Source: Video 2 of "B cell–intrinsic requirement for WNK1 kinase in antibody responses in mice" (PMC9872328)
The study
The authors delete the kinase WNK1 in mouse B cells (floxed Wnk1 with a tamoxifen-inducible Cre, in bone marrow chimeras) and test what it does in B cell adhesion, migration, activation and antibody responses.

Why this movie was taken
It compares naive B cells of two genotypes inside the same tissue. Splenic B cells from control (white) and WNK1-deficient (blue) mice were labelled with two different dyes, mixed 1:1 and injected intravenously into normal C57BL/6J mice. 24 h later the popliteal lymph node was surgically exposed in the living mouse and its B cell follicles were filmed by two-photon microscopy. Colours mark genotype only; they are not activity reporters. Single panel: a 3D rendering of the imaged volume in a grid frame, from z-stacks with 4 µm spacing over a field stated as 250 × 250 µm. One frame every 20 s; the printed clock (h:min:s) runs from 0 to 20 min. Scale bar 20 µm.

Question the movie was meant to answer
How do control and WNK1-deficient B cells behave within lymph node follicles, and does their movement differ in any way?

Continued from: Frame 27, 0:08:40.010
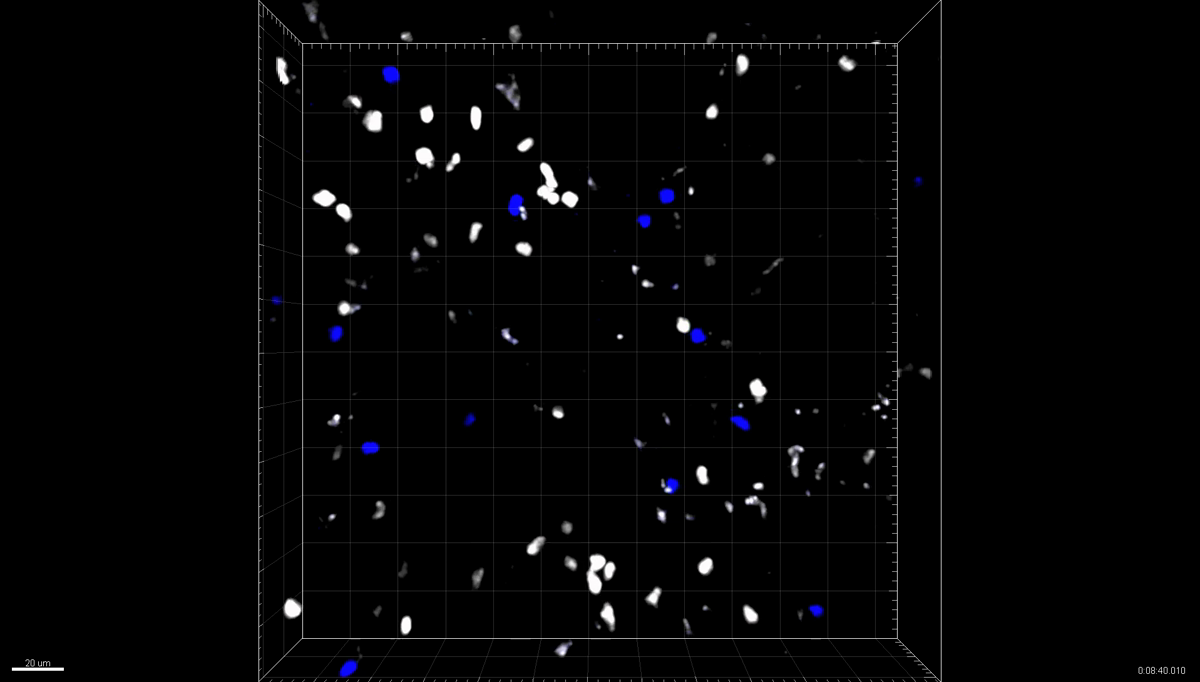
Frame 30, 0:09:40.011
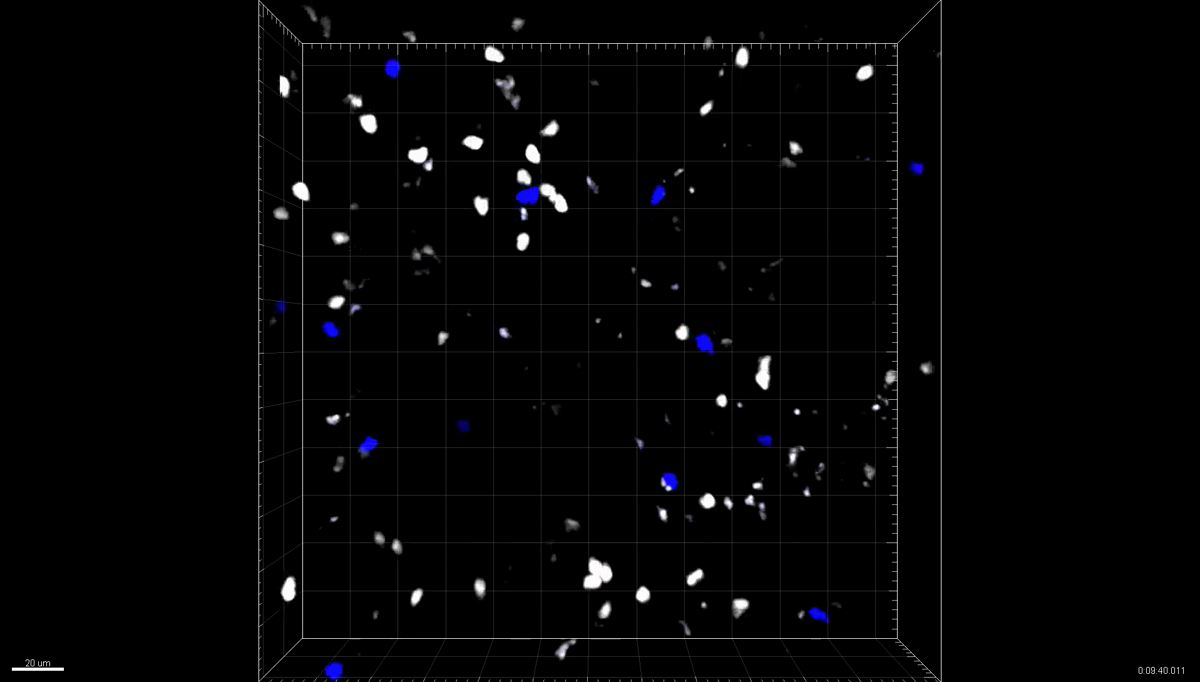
WNK1-deficient B cells again show that they can crawl fast in bouts, while the population stays slower than the controls. The mutant that was already running continues on roughly the same heading for about 11 µm, drawn out thin before it shortens and dims, probably as it dives in depth. Its run now lasts about two minutes, so polarity and traction can persist in at least this cell. Most other mutants move only 1–4 µm, though three reach about 5–6 µm.

Many controls still cover about 8–12 µm, while some shift 3–6 µm. In the upper mid-follicle, the tight control group opens: two cells crawl about 10 µm away from it, one coming up against a WNK1-deficient cell. That mutant broadens and advances about 6 µm toward the group, so here both genotypes contribute to the encounter, although projection cannot prove contact.

One mutant and several controls fade from view, probably in depth, so both genotypes' paths remain incomplete.

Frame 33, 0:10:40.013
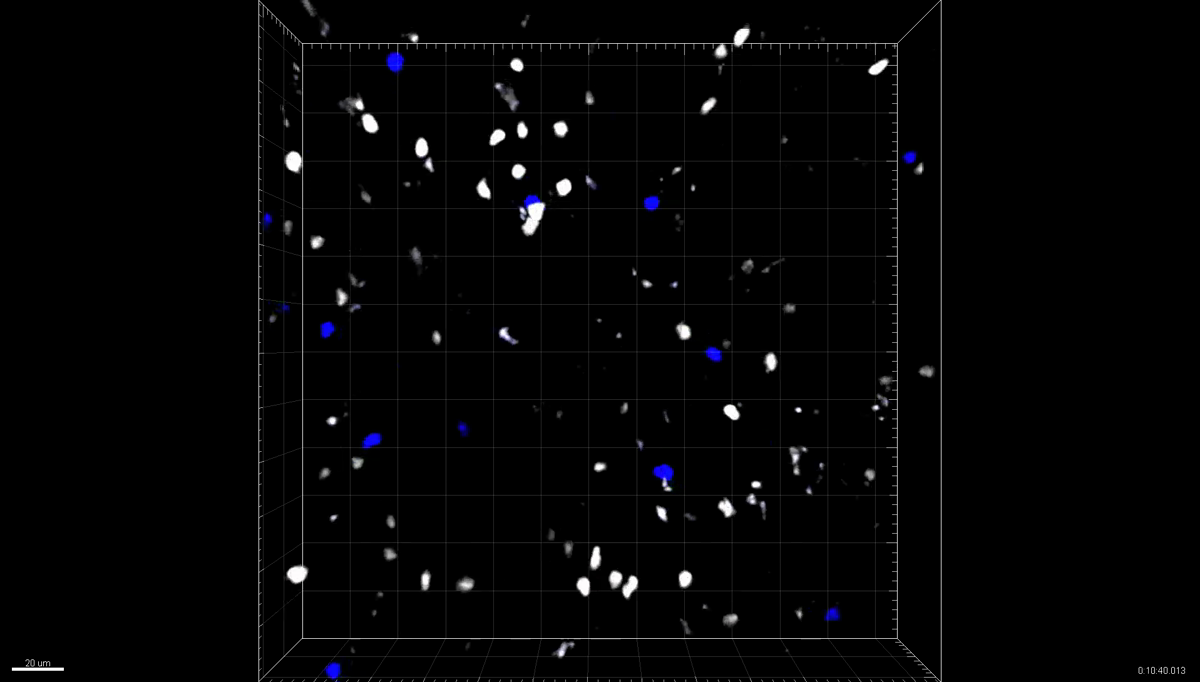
Control B cells keep sweeping through the follicle, while most WNK1-deficient cells survey little tissue. Many controls cover about 6–10 µm this minute, in the range of the 7.9 µm/min mean measured for wild-type B cells in popliteal node follicles (PMC9627044); one near the side of the volume advances steadily for about 12 µm, although a few barely move. Mutants mostly shift 1–4 µm, with three reaching 5–6 µm.

In the upper mid-follicle, the two adjoining controls beside a mutant part: one crawls about 6 µm away, while the other slides about 9 µm across the mutant's flank. There it meets a third control arriving from the opposite side. The mutant rounds up and moves only about 3 µm, so faster cells again drive the encounters. Slow mutants probably sample less stromal surface, which could reduce their chance of finding antigen.

The lower control cluster opens into separate cells, again fitting brief crowding. A dim mutant, probably the earlier runner, vanishes within 40 s, consistent with its suspected dive, as another appears at the side.

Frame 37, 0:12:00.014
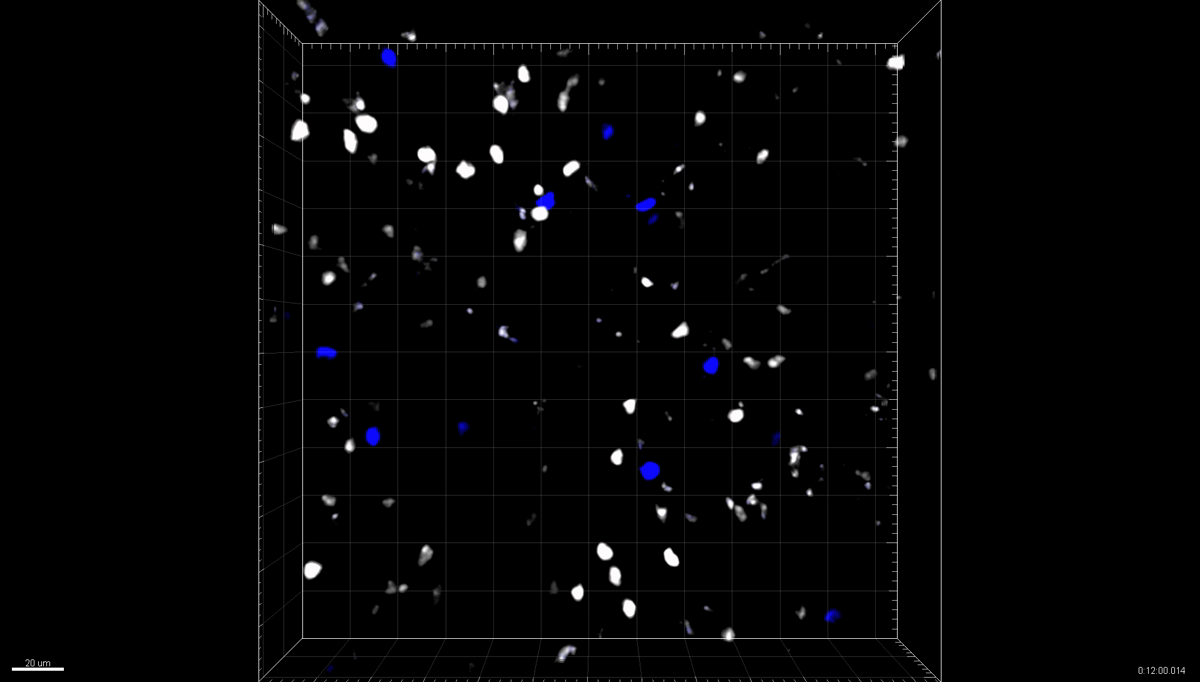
Control B cells keep searching faster, and several now share a heading. Over these 80 s, five in the upper mid-follicle each crawl about 8–13 µm in broadly the same direction. Nearby mutants and faint tissue fragments do not follow, so this is not drift. A common stromal route or local cue is possible, but so is chance. Other controls stall within about 3 µm.

Most WNK1-deficient cells shift about 0–5 µm while lengthening or rounding up. One near the side, however, covers about 9 µm, mostly in the first 60 s, then slows and broadens across its path. This second cell to crawl well confirms that WNK1 loss slows migration without abolishing it. Two more mutants become visible, one beside a slow mutant and a faint one close to where the earlier runner was lost, perhaps the same cell rising again.

The two controls that met beside the upper mutant part: one leaves by about 7 µm while the other stays alongside. A third control emerges on the mutant's far side, probably from depth. The mutant itself shifts about 6 µm, so it is slow rather than anchored.

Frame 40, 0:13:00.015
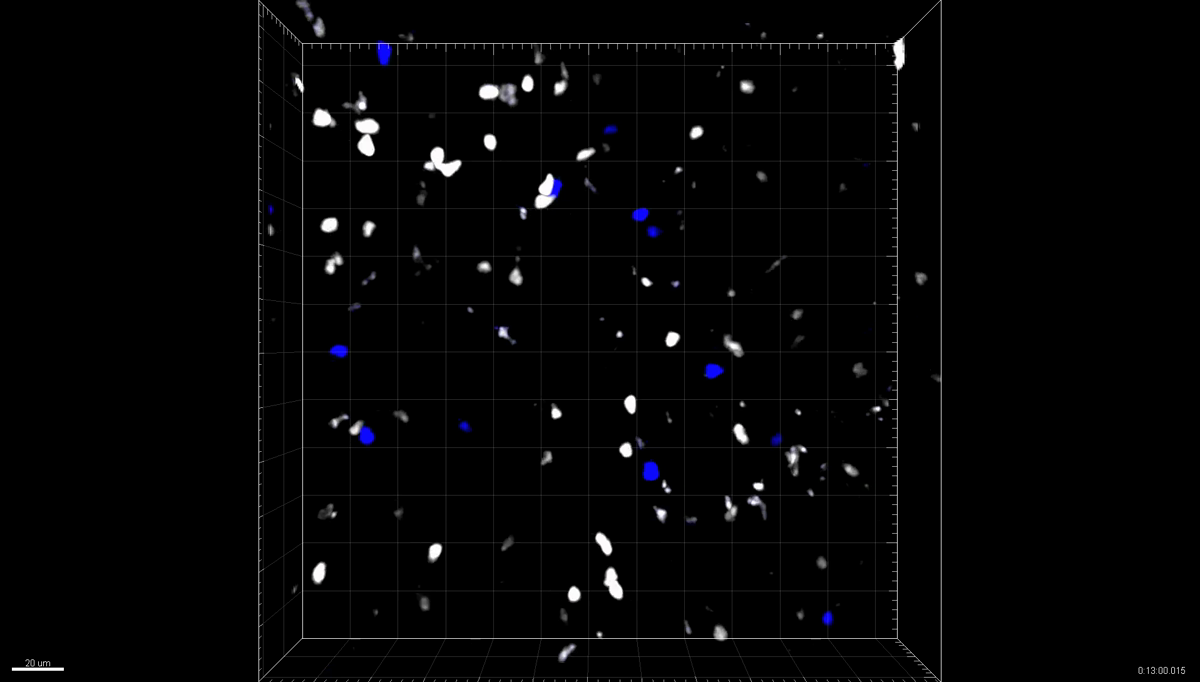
Control B cells disperse again and slow: those in the upper mid-follicle, which include cells that may have shared a heading earlier, now move in different directions, so that common heading was probably brief or chance. Some controls crawl about 6–10 µm this minute, but the typical one covers only about 4 µm. One, probably the cell that left the upper WNK1-deficient B cell before, sustains about 14 µm away from it; several others stay within 3 µm.

Most WNK1-deficient cells move 0–3 µm, and three in the follicle's mid and lower regions hardly shift. The side cell that ran earlier advances about 5 µm more, and an adjoining mutant pair spreads apart by a similar amount per cell, again pointing to a partial defect.

Two controls close over the upper mutant's flank as all three advance, hiding much of it; another control crawls about 7 µm up to a mutant that moves only about 3 µm. Such encounters need no genotype-specific adhesion. One apparently persistent control pair may be an exchange, with one member dimming while another brightens in its place, probably by crossing in depth.

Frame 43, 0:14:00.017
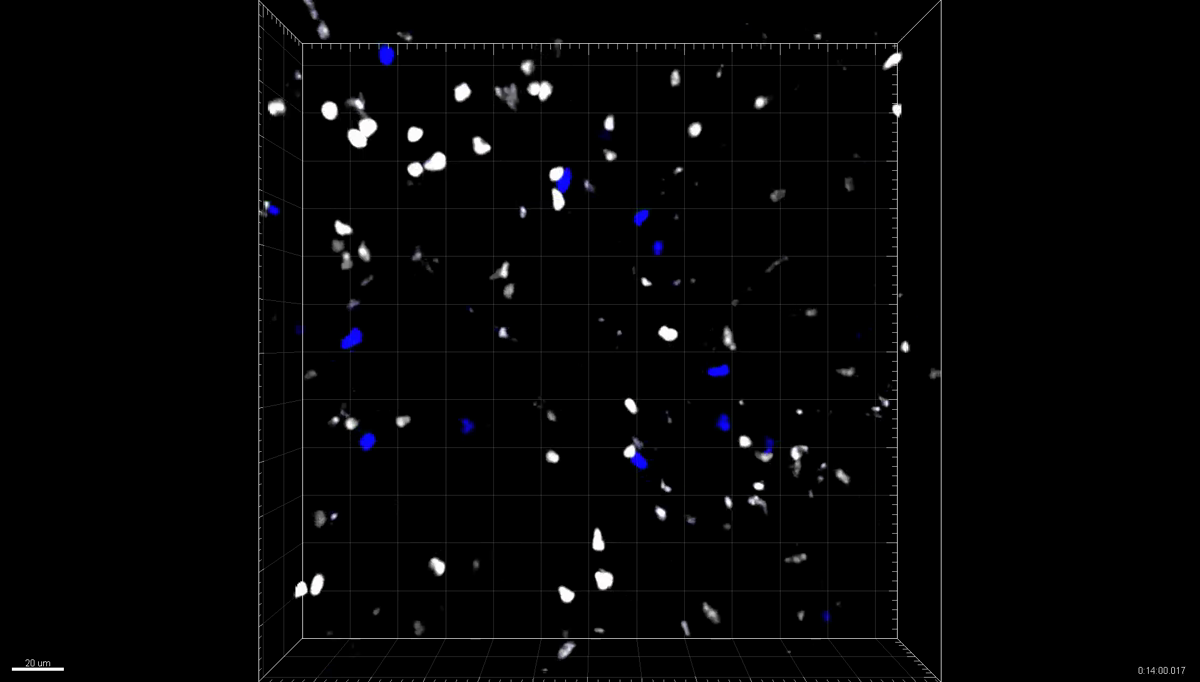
The gap between genotypes narrows this minute: several WNK1-deficient B cells crawl well while many control B cells slow. Most mutants shift only 1–4 µm, but three reach about 6–7 µm. One near the side stretches along its heading as it covers about 7 µm, so polarity and traction are working together in that cell. The fastest controls cover about 9–10 µm, but many move only 2–6 µm and some hardly shift, as expected of stop-and-go crawling.

A lower WNK1-deficient cell advances about 6 µm up against a control that moves only about 2 µm, so mutants can initiate encounters too. The upper mutant travels about 4 µm with one control still beside it while the second trails along its flank, leaving more of the mutant exposed. Shared stroma or weak contact could keep them together.

The upper control cluster compacts, then opens into two cells, while the cell above brightens from a faint profile, probably rising in depth. A mutant also emerges, as others dim.

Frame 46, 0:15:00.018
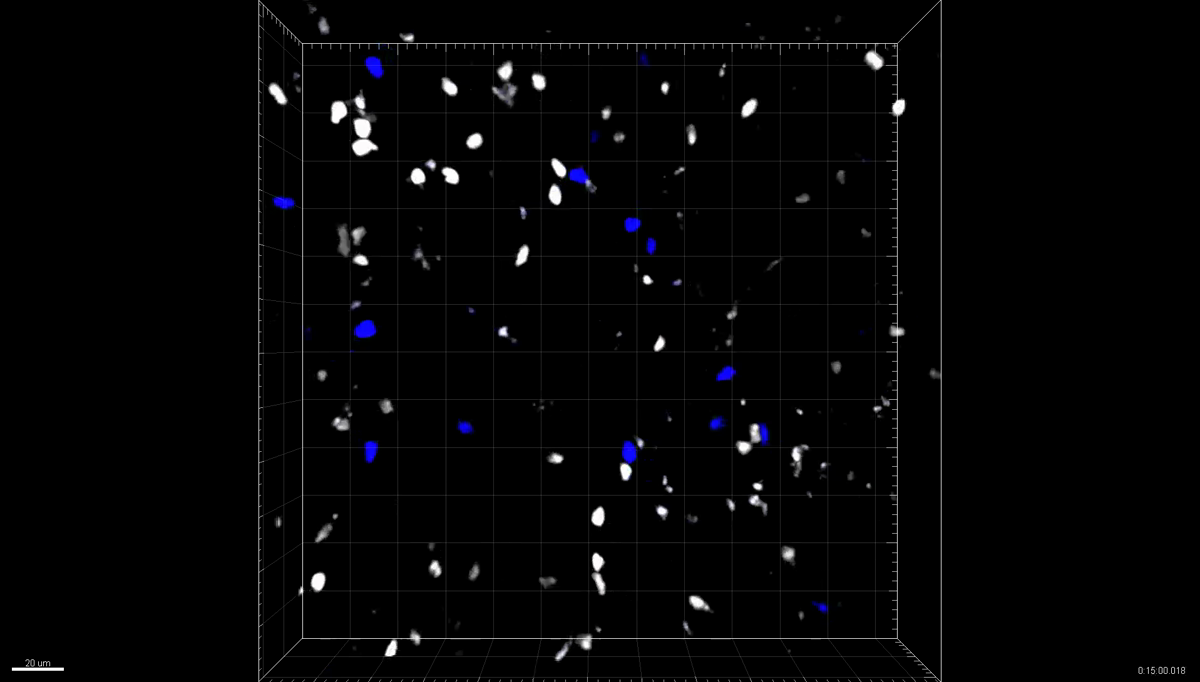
WNK1-deficient B cells again keep up with many control B cells, because the controls are mostly slow this minute. Five or six mutants shift about 5–6 µm and the rest about 1–4 µm. Many controls cover only 2–7 µm, and the fastest reach about 9–10 µm, so the difference shows mainly in the top speeds.

The upper mutant crawls about 6 µm clear of its two control companions, which barely move. Their long association was therefore reversible, and this mutant could generate enough traction, and release its grip enough, to leave. That argues against irreversible sticking in this cell, though slow detachment could still limit others. In mid-follicle, a control slides about 8 µm across a mutant's flank as the mutant shifts about 5 µm the opposite way.

Two upper controls merge into one outline within 20 s, then resolve into two by the end, again consistent with overlap. Another control brightens while crawling about 10 µm as its neighbour dims away, probably moving to different depths.

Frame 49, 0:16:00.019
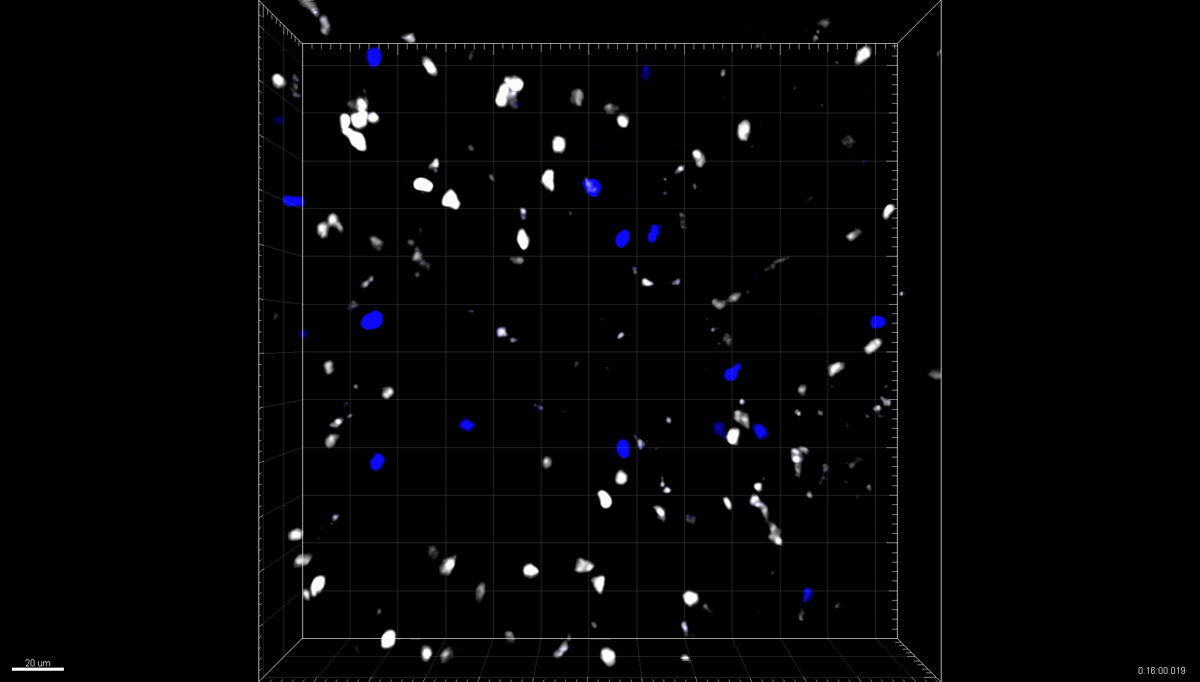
WNK1-deficient B cells again crawl in useful bouts, and the controls regain only some of their lead. Five or so mutants move about 5–7 µm this minute; the one near the lower edge covers about 7 µm, while most others shift 1–4 µm. The quicker controls reach about 9–11 µm, but several stay within 5 µm, so both genotypes still stop and go and their ranges overlap.

The upper mutant continues about 7 µm away from its former control companions, which crawl 6–9 µm the other way. It passes over a nearly still fragment, so this is true crawling rather than drift. Its escape is now sustained, further weakening irreversible sticking as the explanation in this cell. Just below, two neighbouring mutants slide past each other by 5–7 µm.

The upper-side control cluster tightens again as two other controls converge nearby, probably another transient crowding. Two controls draw away from a lower mutant, exposing it though it moves only about 2 µm. Cells of both genotypes appear or vanish, probably through depth.

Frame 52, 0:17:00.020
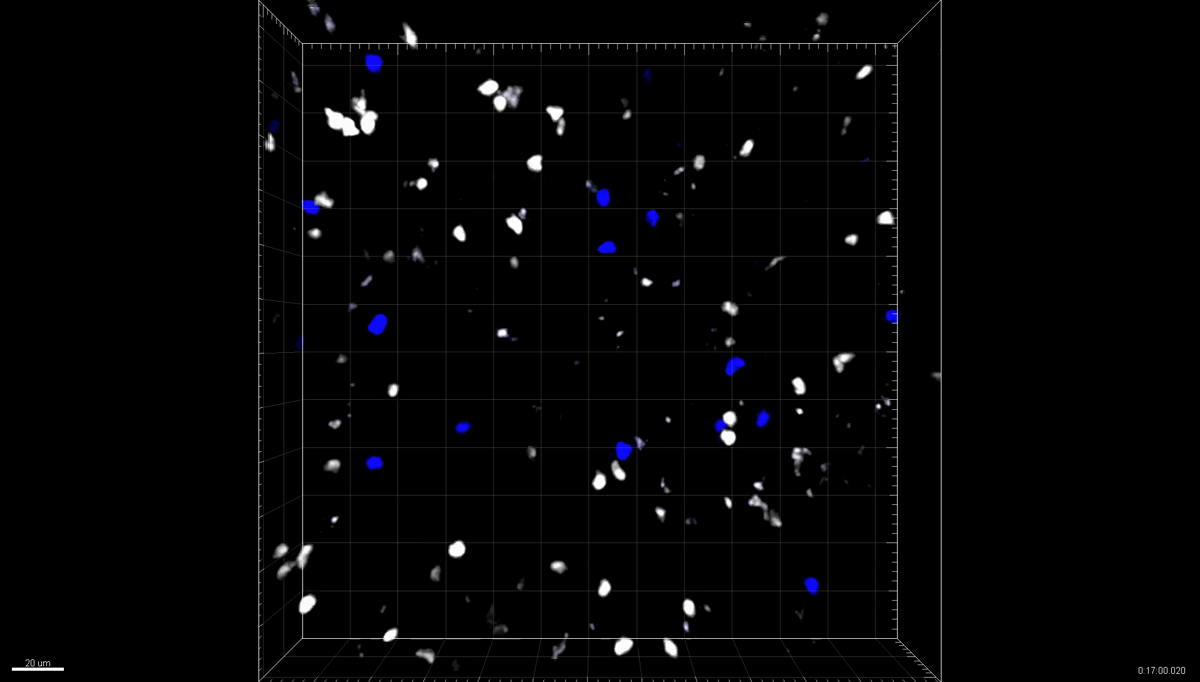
WNK1-deficient B cells vary widely this minute: five crawl about 6–7 µm, while most others shift 1–4 µm, some scarcely changing place. The upper mutant moves clear of the small fragment it had overlapped, which stays put, so it really is gripping the tissue and crawling. Below it, the two mutants that slid past each other move apart, their gap widening from about 12 to 21 µm. Repeated productive bouts in neighbouring mutants again suggest a partial defect, or a local stretch of tissue that favours movement.

Control B cells still hold the top speeds: one in the upper follicle travels about 13 µm on a steady path, and several others cover 7–12 µm, though some stall. Near the side, a control moving about 9 µm and a mutant moving about 7 µm converge, so both bring about this encounter. Two other controls close into one profile, while the upper-side cluster rearranges without dispersing. A faint control brightens nearly in place, probably by rising in depth.

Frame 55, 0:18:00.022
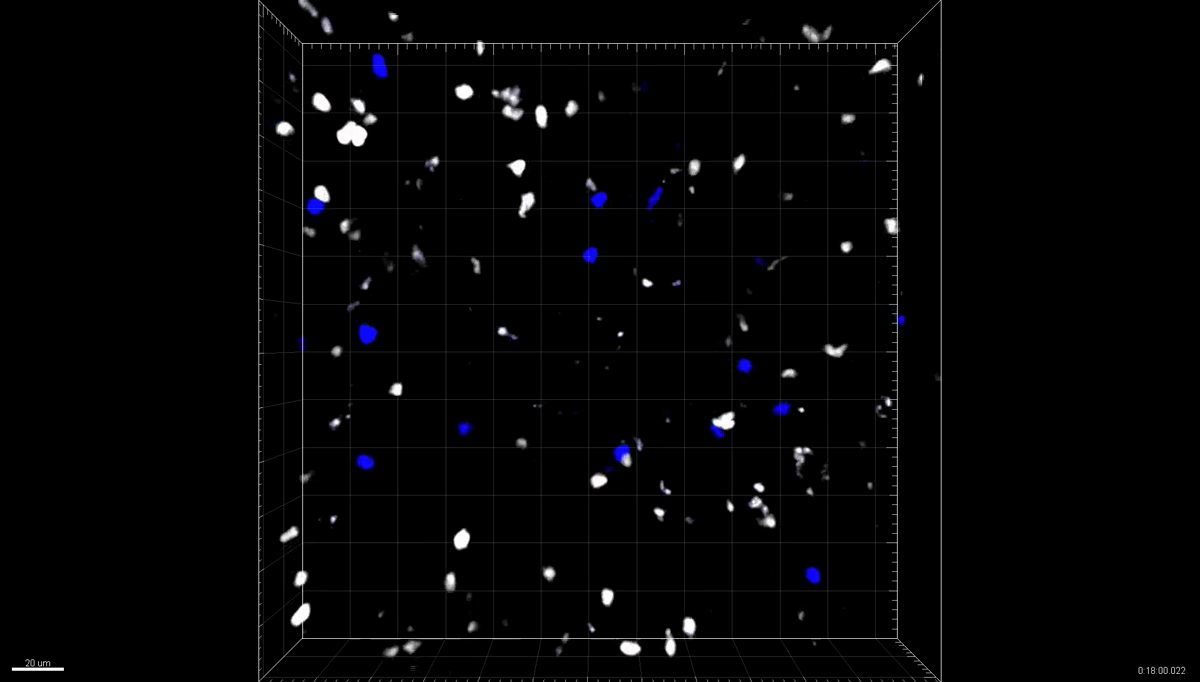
WNK1-deficient B cells still crawl in bouts, while control B cells keep the highest speeds. Three mutants cover about 7–8 µm this minute, one about 5–6 µm, and most others 1–4 µm. Two of the faster cells stretch along their paths, so polarised protrusion and traction can work together without normal WNK1. The two mutants that slid past each other keep parting, their gap widening from about 21 to 34 µm, but the upper mutant beside them now stalls. A locally favourable path therefore does not speed every mutant, and stop-and-go crawling persists in this genotype.

One control travels about 13 µm while dimming, probably angling in depth; several others reach 7–10 µm, and some barely move. In the upper-side cluster, one control leaves by about 9 µm as two others merge into one outline, then become two-lobed, again favouring overlap. Elsewhere, two controls close over a nearly stationary mutant, while another slides onto a second stalled mutant. The faster cells thus make these encounters, though projection cannot prove contact.

